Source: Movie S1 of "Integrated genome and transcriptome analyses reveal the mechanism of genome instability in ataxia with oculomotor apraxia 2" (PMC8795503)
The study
The authors work on Senataxin (SETX), an RNA/DNA helicase mutated in the neurodegenerative disease ataxia with oculomotor apraxia 2. They compare cells with and without working SETX, using patient cells, knockouts and siRNA depletion, and examine their chromosomes, DNA damage and transcription.

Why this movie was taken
It is the control of a pair of live-cell movies. Human U2OS cells stably express GFP-tagged mouse 53BP1, a DNA damage-response protein. They were transfected with a non-targeting control siRNA; the companion movie uses SETX siRNA. Medium was changed for live imaging 36 h after transfection. There is one grayscale panel, in which brighter means more GFP-53BP1. There is no separate DNA marker. The frame interval, total duration and scale are not given, and no clock or scale bar is visible in the first and last frames.

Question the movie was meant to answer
In control-treated cells, how is GFP-53BP1 distributed in the nuclei over time, and do the number, brightness or position of any foci, or the shape and number of nuclei, change as cells are followed?

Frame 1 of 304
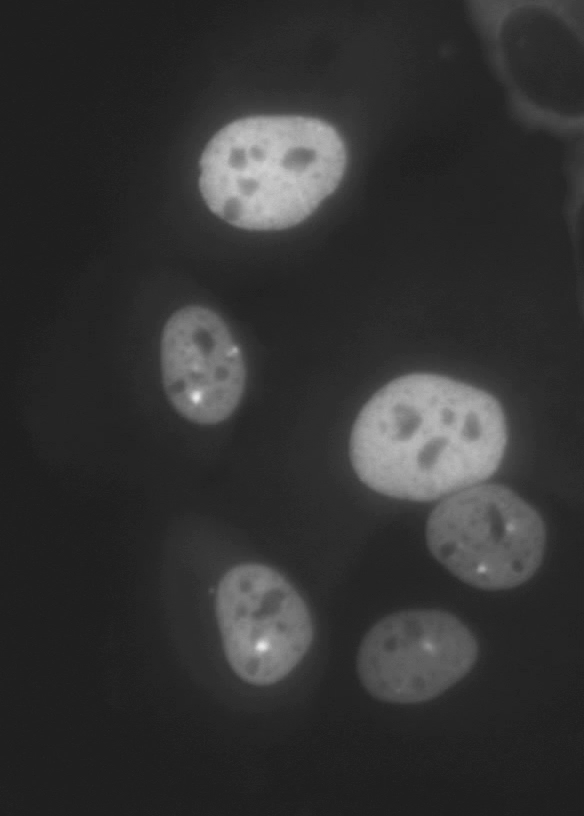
These U2OS cells carry GFP-53BP1, a chromatin-binding repair protein that, in other work, roams the nucleoplasm until a double-strand break modifies nearby histones. It then reads methylated H4K20 and ubiquitinated H2A and accumulates as a focus that favours end joining over resection. In G1, large "nuclear bodies" of 53BP1 also shelter DNA left under-replicated in the previous cycle and carried through mitosis. SETX unwinds RNA/DNA hybrids, which can obstruct replication forks, so its loss could add to such lesions. These cells, given control siRNA, supply the baseline.

All six fully visible labelled nuclei are in interphase, with smooth outlines and 53BP1 spread through the nucleoplasm but depleted from the nucleoli, which form the dark islands. Four smaller, dimmer nuclei each hold one or two compact foci, so a little 53BP1 is concentrated at a few sites while most stays dispersed. The two largest, brightest nuclei show no distinct foci, though their high diffuse pool could hide weak ones. Probably the small nuclei are in G1 and the large ones in S or G2, but without a cell-cycle marker this is a guess. A cell at the edge has signal in its cytoplasm and a dark nucleus, perhaps from mislocalised or truncated reporter, or from autofluorescence.

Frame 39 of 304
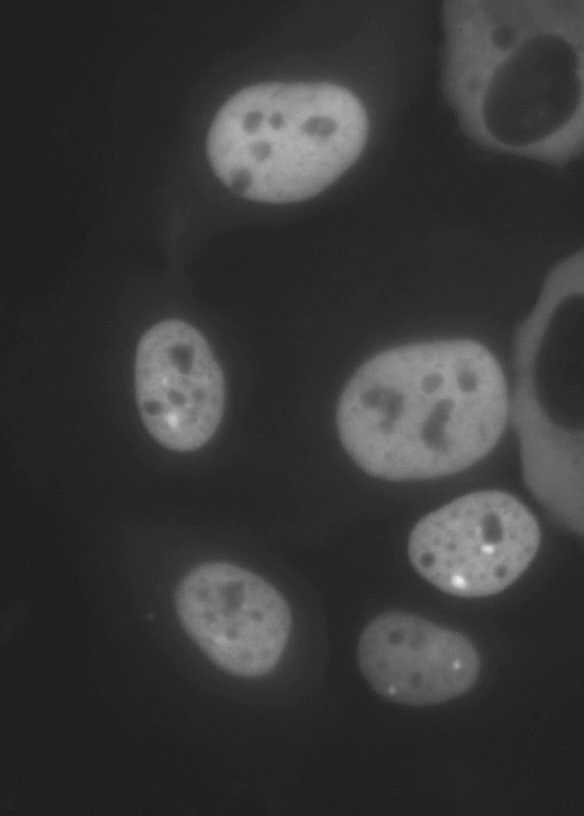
Every tracked nucleus stays in interphase, while 53BP1 redistributes at individual sites. The dimmest nucleus, at the lower right, responds most: its single clear focus becomes about six sites within the first nine frames, then falls back to two weaker ones. Probably several lesions recruit 53BP1 briefly, although nuclear movement through focus may change the count. In the lower-left nucleus the single strong focus is lost early and does not return, though the nucleoli stay distinct: probably 53BP1 dissociated after repair or as the lesion was processed, unless the site moved out of the focal plane.

In the cell touching the large central nucleus, the outer site persists, while the one beside the large nucleolus fades, then reappears. The whole nucleus also brightens, so a rise in reporter level or sharper focus may contribute as much as new recruitment. The upper-left nucleus keeps a bright site, but it becomes less compact, and smaller spots come and go.

The two large nuclei still lack clear foci; they expand slightly and dim, perhaps through dilution or bleaching. A second cell with cytoplasmic signal moves in. Its dark nucleus argues for a large reporter fragment that cannot be imported, because free GFP would diffuse into the nucleus.

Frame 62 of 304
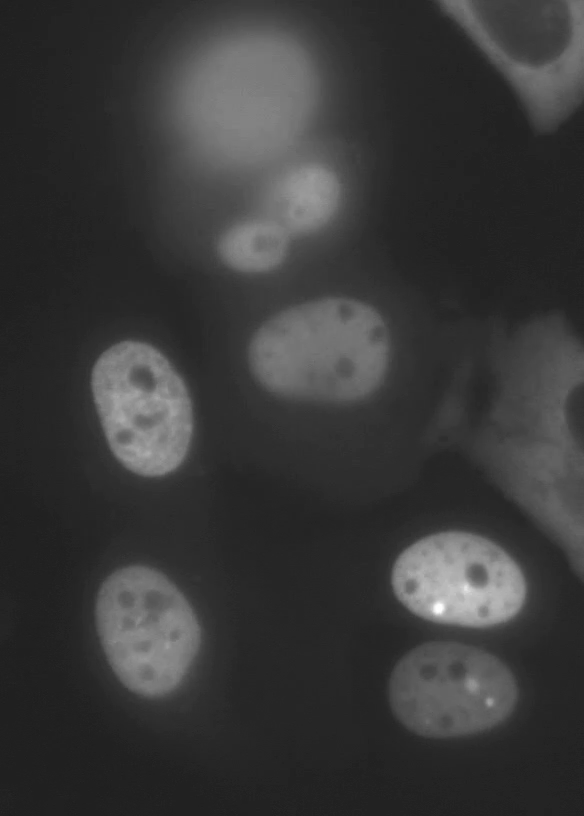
The two large, focus-free nuclei had evidently left G1, as guessed: both cells enter mitosis. The central cell goes first, its 53BP1 turning granular just before the nuclear envelope breaks down and 53BP1 floods the whole rounded cell; it then splits into two daughters that spread and reconcentrate 53BP1 in nuclei. In other work, mitotic kinases phosphorylate 53BP1 and block its recruitment to breaks, preventing harmful telomere fusions (PMC4270212, PMC6751209). The top cell has passed through the same granular stage and has now rounded up too.

The central cell's daughters differ. The lower has one smooth nucleus; the upper appears to have two small nuclei or lobes, perhaps from chromosome missegregation or from squeezing by its rounded neighbour. Neither shows clear foci, so inherited damage is not yet evident.

In the upper-left interphase nucleus, the strong site persists and then fades, leaving mottled 53BP1, probably through dissociation or a focal shift. The two lower-right nuclei retain foci, although the inner site in the brighter one weakens.

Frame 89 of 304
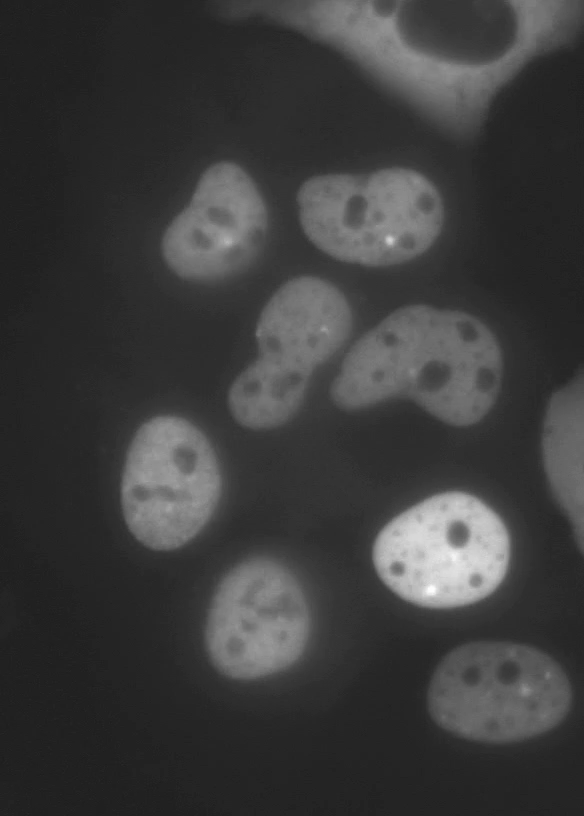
The top cell completes mitosis, and both daughters re-form nuclei and take GFP-53BP1 back in. The rounded cell gives way to several bright patches, then to two lobed nuclei that enlarge and regain nucleoli. Soon afterwards each daughter shows 53BP1 foci, the strongest beside a nucleolus in the right-hand one, and these persist to this frame. Appearing in both sisters early in G1, they are probably nuclear bodies over DNA left under-replicated by the mother, although new breaks, or mitotic damage marked only once 53BP1 recruitment resumed, are also possible.

The earlier suggestion of two small nuclei in the central cell's upper daughter now looks wrong: the lobes stay joined, forming one dumbbell nucleus. Its shape outlasts the neighbour's rounding, which favours uneven reassembly, though crowding may still contribute. Faint spots now appear in it, and its sister bends into a bean shape.

The lower-left nucleus gains a small focus and loses it again, while the brightest nucleus keeps its peripheral site throughout, so foci differ greatly in lifetime.

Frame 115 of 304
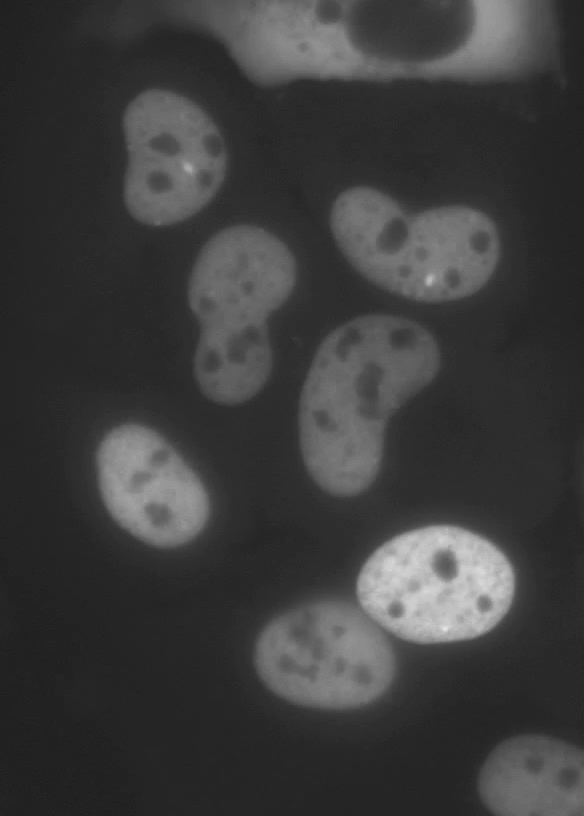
The two daughters of the top cell keep their 53BP1 foci near the nucleoli throughout, even as their nuclei move and reshape. This persistence fits the nuclear-body reading better than quickly repaired breaks; in other work, such bodies can last through G1. In the right-hand sister, the main site becomes elongated and then looks like a close pair, perhaps from local chromatin movement, two sites coming together, or rotation of one irregular body.

The brightest nucleus behaves differently: its long-lived peripheral focus gradually shrinks to a faint spot while the nucleus enlarges. Its nucleoli stay sharp, so a gross focal shift is unlikely. Probably the lesion is being resolved, possibly as the cell enters S phase, when nuclear bodies normally dissolve, but no marker shows this.

The central cell's daughters lose most of their faint spots, so those sites were transient or weak. Their dumbbell and bean shapes persist, and no cell divides. The lower-right nucleus's foci fade as it leaves the field.

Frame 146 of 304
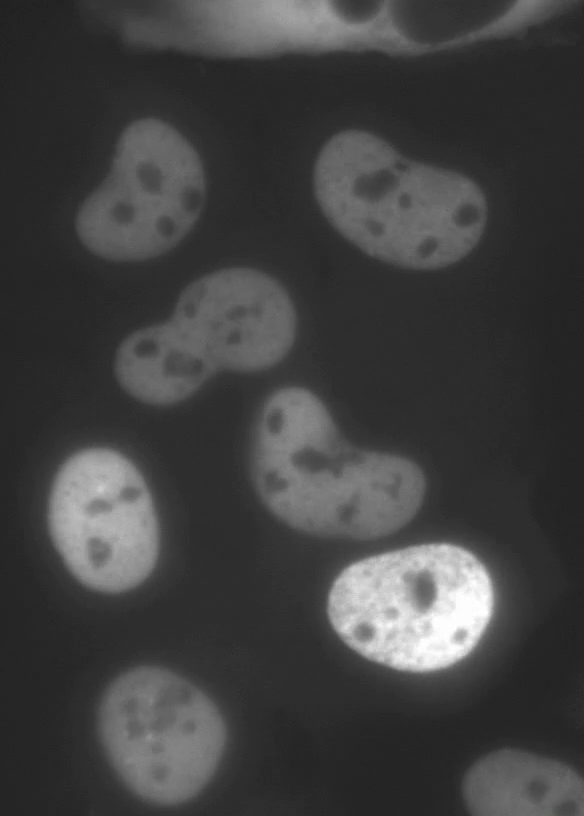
The two sisters of the top cell dissolve their long-lived 53BP1 foci almost together: both main sites weaken steadily over the first third of the interval and are reduced to a haze or gone by its midpoint, and neither regains its former strength. The right-hand sister briefly gains two or three small spots near its edge as the main one goes, and these fade too. The nucleoli stay sharp, so a focal shift is unlikely. Such near-synchronous loss of the main sites in sisters suggests a shared cell-cycle timer rather than independent repair, strengthening the nuclear-body reading. In other work, these bodies form in G1 and are lost in early S phase (PMC5751214); probably these cells are entering S, though no replication marker confirms it.

The brightest nucleus also loses the last trace of its peripheral focus and stays clear. Its diffuse 53BP1 signal rises, perhaps through reporter accumulation, and could mask weak sites.

Its former neighbour moves away and gains several small spots around its nucleoli, which fluctuate and partly persist. These may mark new breaks or replication stress, so control cells still acquire lesions. The dumbbell and bean nuclei keep their shapes, and no cell divides.

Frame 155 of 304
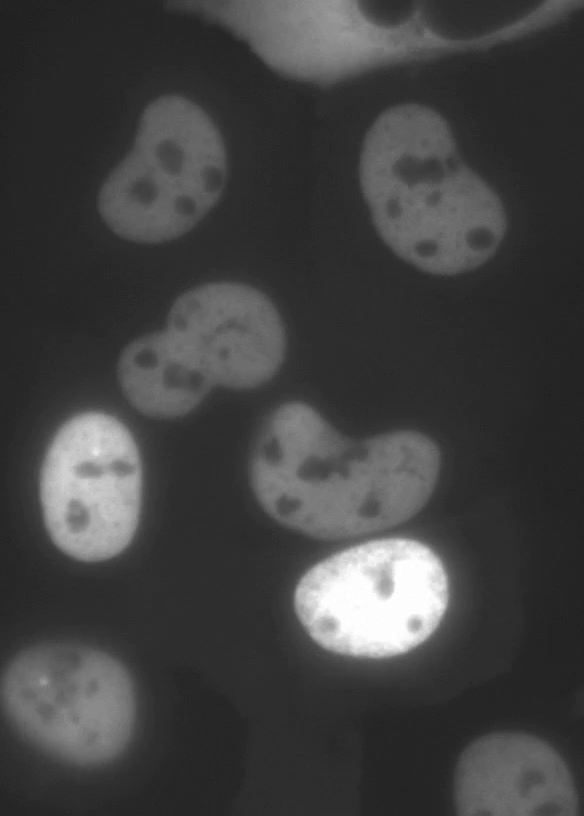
The brightest nucleus concentrates its 53BP1 further: over the interval it brightens and its projected area shrinks by about a tenth, while its large nucleolus becomes narrower and less distinct. The cell is probably beginning to round, making the nucleus thicker, as would fit late G2 or the approach to mitosis. The envelope is still intact and the 53BP1 still nuclear, so mitosis has not begun. Continued reporter accumulation or a stress-induced contraction is also possible. The signal is close to saturation, which partly fills in the nucleoli and means foci can no longer be excluded here.

The lower-left nucleus, with its cluster of small nucleoli, shows local recruitment: it builds one clear focus as it migrates to the edge, probably an isolated new or growing lesion in a control cell. The bright oval nucleus above it does not follow. A faint spot beside one of its nucleoli stays weak and fades into the nuclear texture, while its diffuse 53BP1 keeps rising.

The top cell's daughters remain free of obvious foci, so their earlier loss appears lasting. The dumbbell and bean nuclei keep their shapes.

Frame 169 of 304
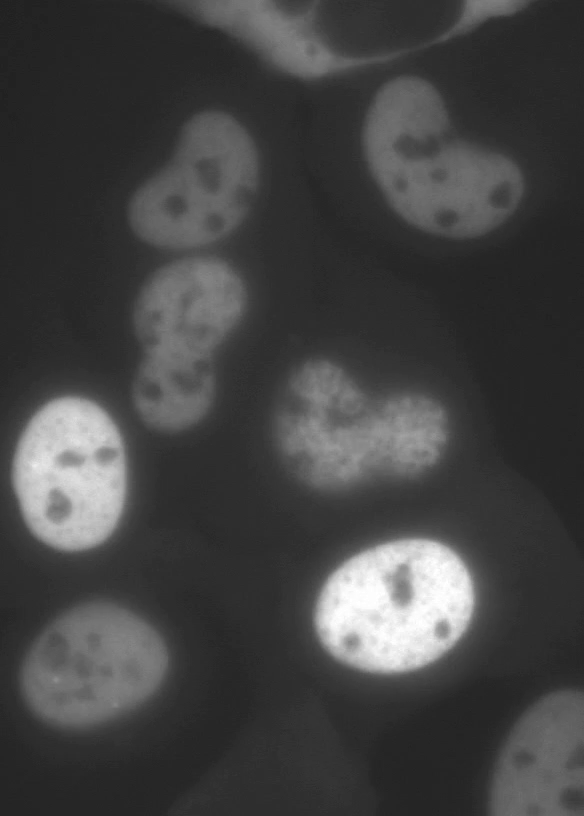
The bean-shaped daughter of the central cell is now entering its own mitosis. Its 53BP1 stays smooth around sharp nucleoli for most of the interval, then turns coarsely granular as the nucleoli fade. This is probably prophase: condensing chromosomes partition the 53BP1 between them while nucleoli disassemble. The signal remains largely nuclear, so envelope breakdown is not evident. Rounding may blur it, but defocus alone would not create this texture. Its dumbbell sister becomes mottled in the upper lobe, perhaps following.

Nearly a full cycle has thus passed since their birth. If the top cell's daughters run at a similar pace, they lost their foci roughly mid-cycle, compatible with S phase.

The brightest nucleus re-expands and dims, with nucleoli sharpening, so the suggested approach to mitosis now looks wrong; its contraction was reversible.

The lower-left nucleus keeps a weaker focus beside its nucleoli and gains a peripheral one, while the bright oval nucleus stays free of clear foci.

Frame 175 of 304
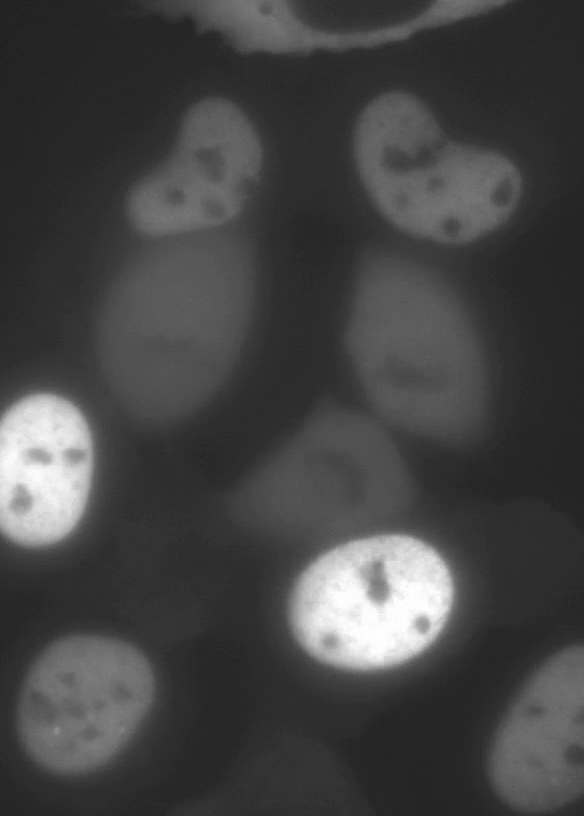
The bean-shaped cell completes chromosome segregation, confirming that its granular nucleus was in prophase. Its envelope breaks down almost at once, diluting 53BP1 through the whole cell, and the chromosomes align as a narrow dark plate that persists briefly. The plate then disappears, and two cells stand apart, each with a dark chromosome mass that still excludes 53BP1. Nuclear import has not yet visibly resumed.

The dumbbell sister follows a few frames later: its 53BP1 turns granular, then floods the cytoplasm, and a plate forms. This close timing suggests that the sisters inherited similar cycle lengths, and neither's odd nuclear shape prevented a plate. The dark chromosomes fit the mitotic block on 53BP1 binding, so damage cannot be judged from foci here.

As the dumbbell cell swells, it flattens the adjoining nucleus of the top cell's left daughter, showing that neighbours can deform nuclei. Both top-cell daughters stay in interphase without obvious foci, while the lower-left nucleus keeps two small ones.

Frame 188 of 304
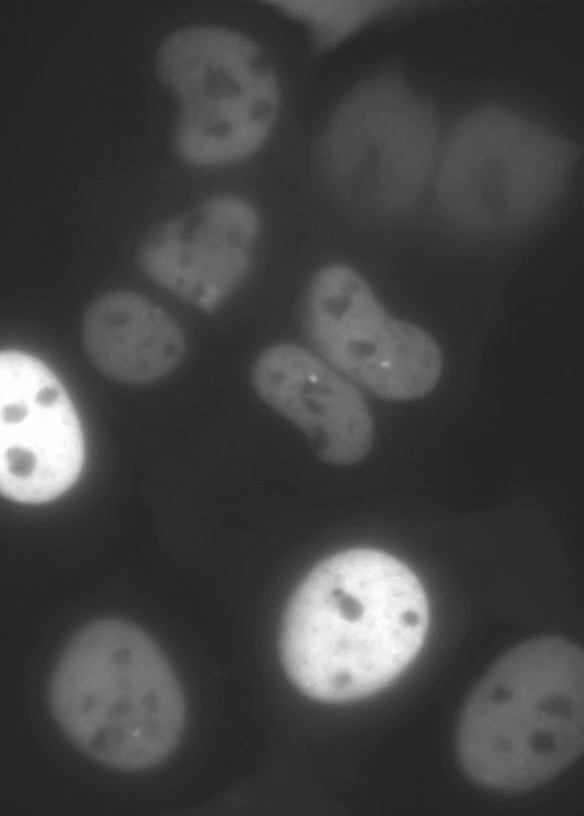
The bean-shaped cell's daughters rebuild their nuclei and draw 53BP1 back in almost at once, but form foci only later, after nucleoli return and the nuclei enlarge. One clear focus then brightens in each sister, the two becoming visible within a frame or so of each other. As in the top cell's daughters earlier, this probably marks nuclear bodies over DNA left under-replicated by the mother; in other work, such bodies often form symmetrically in sisters (PMC5751214).

The dumbbell cell holds its plate a little longer, then divides unequally in appearance. One daughter has a small, smooth nucleus with little focal signal; the other is lobed and mottled, with foci clustered at one tip. Uneven reassembly or mis-segregated, damaged chromatin could explain this, but without a DNA marker neither is shown.

The top cell's right daughter also rounds up and separates into two cells with dark chromosomes, about 118 frames after its own birth. Its foci therefore did disappear mid-cycle, well before mitosis, which fits S phase. Its sister remains in interphase, so their shared timing has drifted. That sister's flattened nucleus rounds out once its neighbour divides, supporting mechanical deformation, although a notch persists.

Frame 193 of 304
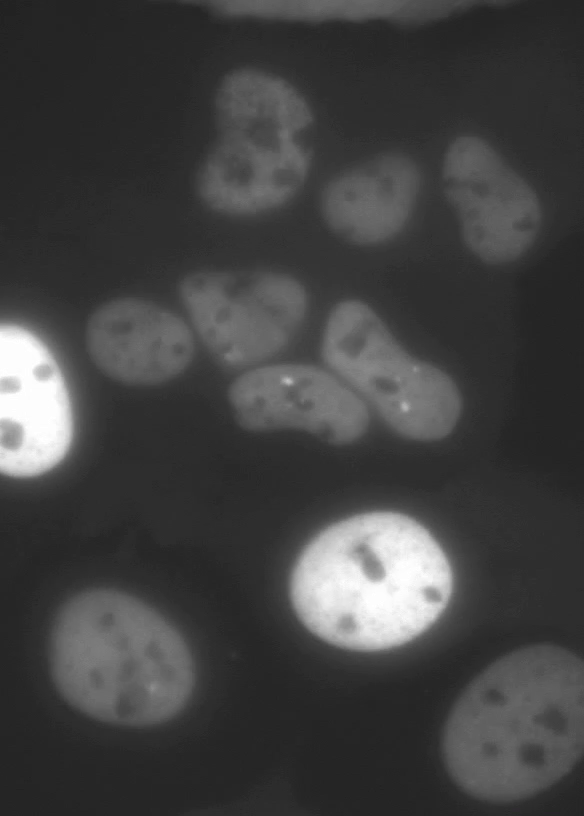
The newest pair, born from the top cell's right daughter, rebuild import-competent nuclei abruptly: 53BP1 is still diffuse through both cells, then within a single frame step it concentrates in two small nuclei while the cytoplasm clears. The nuclei then enlarge and nucleoli reappear. Neither shows a clear focus yet, which matches the lag in the bean-shaped cell's daughters, so it is too early to judge inherited damage.

Their aunt cell, the top cell's left daughter, now seems to be following into mitosis. Its 53BP1 turns from smooth to granular, its nucleoli lose sharp edges and its notch deepens. The texture resembles the earlier prophase nuclei, but nucleoli remain and the envelope looks intact, so this is probably early prophase.

The bean-shaped cell's daughters keep their main foci, and the right-hand one gains a weaker second site, in keeping with stable G1 nuclear bodies. The dumbbell cell's lobed daughter spreads and loses much of its mottling, while its tip cluster weakens, favouring delayed nuclear reassembly over widespread damage.

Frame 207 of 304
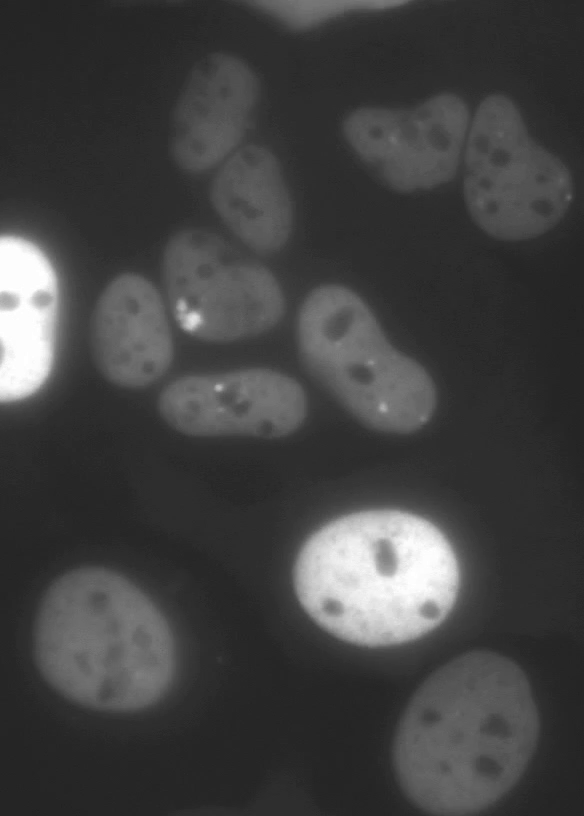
The lobed daughter of the dumbbell cell now mounts the strongest 53BP1 response yet seen in this movie. Its tip cluster stays weak at first, then intensifies over the second half of the interval into several bright, packed foci, while its sister stays clear. The earlier suggestion that this cluster was fading, arguing against damage, now looks wrong. Confinement to one tip suggests many lesions in one chromatin region, perhaps from a mis-segregated or broken chromosome. Better focus as the nuclei separate may add brightness, but hardly explains such a rise.

The top cell's left daughter was indeed in prophase: it rounds up, divides and rebuilds two nuclei with clear nucleoli. They lack obvious foci, though they may be too young.

The slightly older cousin pair, from the right daughter, now gain small foci, several in one and a peripheral spot in the other, repeating the post-mitotic lag expected of nuclear bodies. The bean-shaped cell's daughters keep their foci, while the lower-left nucleus loses its last clear one.

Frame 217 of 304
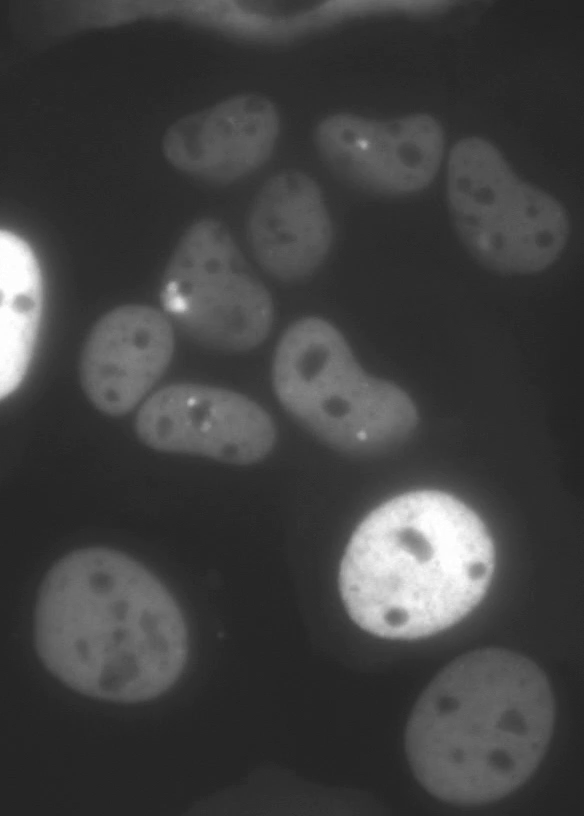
The youngest cells hold 53BP1 at a few weak sites, with one clear case of consolidation, as expected when early G1 nuclear bodies mature. In the left nucleus of the right daughter's pair, the scattered small spots give way to one dominant focus beside a nucleolus. Its sister's peripheral spot fades, leaving a hazy one elsewhere. The left daughter's pair, slightly younger, begins to follow: one nucleus gains faint specks early in the interval, and the other shows still fainter ones beside its nucleoli only toward the end. This repeats the lag after division.

The lobed daughter's packed foci merge into two or three larger patches but stay confined to one tip, so the damage response persists without spreading. Clustering of damaged chromatin could explain this, though rotation or defocus may blur neighbouring foci together.

Both of the bean-shaped cell's daughters retain their main focus. The right one loses its minor spots, while the left keeps several around its nucleolus.

The brightest nucleus turns with its nucleoli in register, so the whole nucleus rotates, probably driven by the cytoskeleton; it and the two large nuclei below gain no lasting foci.

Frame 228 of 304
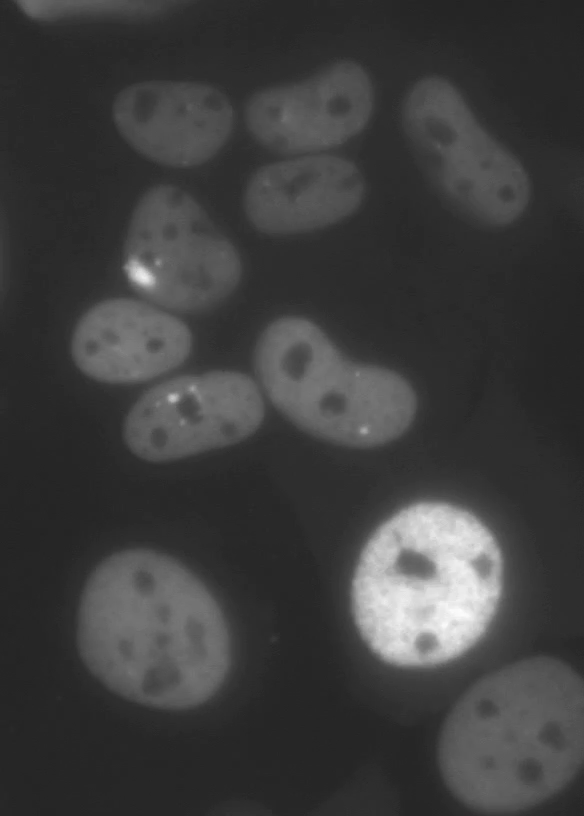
The damaged tip of the lobed nucleus consolidates further: its separate bright patches gradually merge into one elongated 53BP1 compartment, with small spots remaining across the adjoining nucleolus. Because the signal stays intense and local, repair there is evidently not complete. Probably the damaged chromatin is coalescing, although overlap as the nucleus turns could hide distinct foci. Its sister turns and gains no comparable response, so the damage stays asymmetric.

The younger cells hold 53BP1 less stably. In the right daughter's pair, the dominant focus beside a nucleolus weakens early to a faint haze, and the sister loses its hazy site, so my earlier reading of maturing nuclear bodies was premature. Early resolution is possible, but these nuclei are moving and partly blurred, so a focal shift may contribute. In the left daughter's pair, the nucleus that had held the fainter specks brightens spots around its nucleoli, then mostly loses them.

Both of the bean-shaped cell's daughters keep their main foci, and the right one regains a weak second site. No cell divides.

